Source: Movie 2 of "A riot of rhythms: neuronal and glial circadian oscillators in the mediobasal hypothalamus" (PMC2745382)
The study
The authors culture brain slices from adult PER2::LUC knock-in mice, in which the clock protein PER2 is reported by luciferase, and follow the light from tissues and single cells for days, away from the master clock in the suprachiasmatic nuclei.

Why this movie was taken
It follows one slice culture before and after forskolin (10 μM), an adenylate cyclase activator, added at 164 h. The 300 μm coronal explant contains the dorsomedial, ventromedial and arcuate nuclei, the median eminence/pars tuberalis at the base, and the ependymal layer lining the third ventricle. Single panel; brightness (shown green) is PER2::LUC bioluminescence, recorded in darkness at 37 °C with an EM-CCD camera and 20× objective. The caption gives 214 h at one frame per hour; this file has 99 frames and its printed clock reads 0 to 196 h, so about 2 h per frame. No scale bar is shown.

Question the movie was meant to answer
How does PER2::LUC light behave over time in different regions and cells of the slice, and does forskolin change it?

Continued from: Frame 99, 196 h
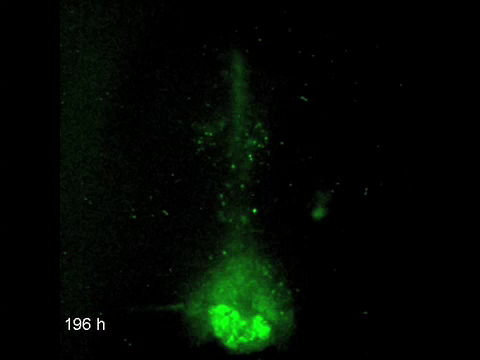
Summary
Each clock cell cycles PER2 through CLOCK/BMAL1-driven transcription and PER/CRY repression, and the slice carries several such clocks without the suprachiasmatic nuclei. The arcuate nuclei peaked near 2-4, 22-24, 46-48, 68-70, 90-94, 110 and 132-134 h, a period of about 22-23 h, with swings that shrank to a nearly flat plateau by 158 h, probably through desynchrony, weaker cellular rhythms or both. The median eminence/pars tuberalis fell with the arcuate in the first cycle, then peaked about 2-4 h later. The presumed dorsomedial nuclei kept a patchy rhythm with scattered cell phases. The dorsal ependymal layer rose as the arcuate fell at 10-14 and 30-34 h, peaked again at 62-64 h, then dimmed in steps that kept a weak trace of this opposition.

At 162 h the basal clumps and a diffuse background rose, and at 164 h PER2 jumped across the arcuate, presumed dorsomedial nuclei and dorsal cells, with smaller ependymal gains, consistent with forskolin raising cAMP and inducing *Per2* through PKA/CREB. Light crested near 166 h, reached a trough at 178-180 h, and crested again in the arcuate at 188-190 h. It was falling by 196 h, with the median eminence turning over about 2 h later each time.

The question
The movie answers partly. It clearly shows region-specific rhythms: at 14 h the ependymal band glows while the arcuate is dimming, and the basal clumps stay bright at 196 h after the arcuate has fallen. Damping shows in the shrinking contrast between arcuate peaks and troughs up to 158 h.

Forskolin very probably changes the light: the 164-166 h surge and the large cycle through 180, 188-190 and 196 h follow a flat plateau. In the paper's companion slice, forskolin at 186 h gave the same surge, followed by at least five further arcuate peaks about 22-24 h apart. Background light jumped at treatment in both slices, as fresh medium might cause; in a later study, drugs were given as complete medium changes, and forskolin still raised amplitude in damped arcuate/median eminence/pars tuberalis and dorsomedial cultures compared with control changes (PMC3084722). This movie itself has no vehicle control, its 162 h change precedes the stated addition, and saturation and untracked cells prevent separating resynchronisation from stronger cellular rhythms.

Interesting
1. The ependymal band moves from strong, near-antiphase cycling to a weak rhythm on a high baseline, brighter at 86 h than at 14 h, that later runs down. Its clock may have lost amplitude while *Per2* expression rose, perhaps as a culture response. Ependyma lining the fourth ventricle also peaks 8-9 h after neighbouring tissue (PMC10073201), so a separate ependymal phase may be general. The level change is clear; the cause is not. Tanycyte- and ependyma-specific reporters, with viability staining, could test this.

2. Ventral cells of the presumed dorsomedial nuclei stood out at 78, 100-104, 120-124 and 152-154 h, often while the arcuate was low, and on one side stayed bright at 172 h as the arcuate cleared PER2. Whole dorsomedial cultures damp faster than arcuate ones (PMC3084722), so these are more likely a few cell groups at scattered phases than a stronger regional clock. I am moderately confident of the pattern, less so of the anatomy. Single-cell tracking with post-hoc marker staining, with and without tetrodotoxin, could test coupling.

3. The median eminence/pars tuberalis lag grew from none in the first cycle to about 2 h near 48 h and 3-5 h by 72-96 h, then was about 2 h after forskolin. A slightly longer period than the arcuate's, with both clocks realigned by the drug, would explain this. Confidence is moderate because of saturation and remodelling. Unsaturated recordings from separated arcuate and pars tuberalis pieces could test it.

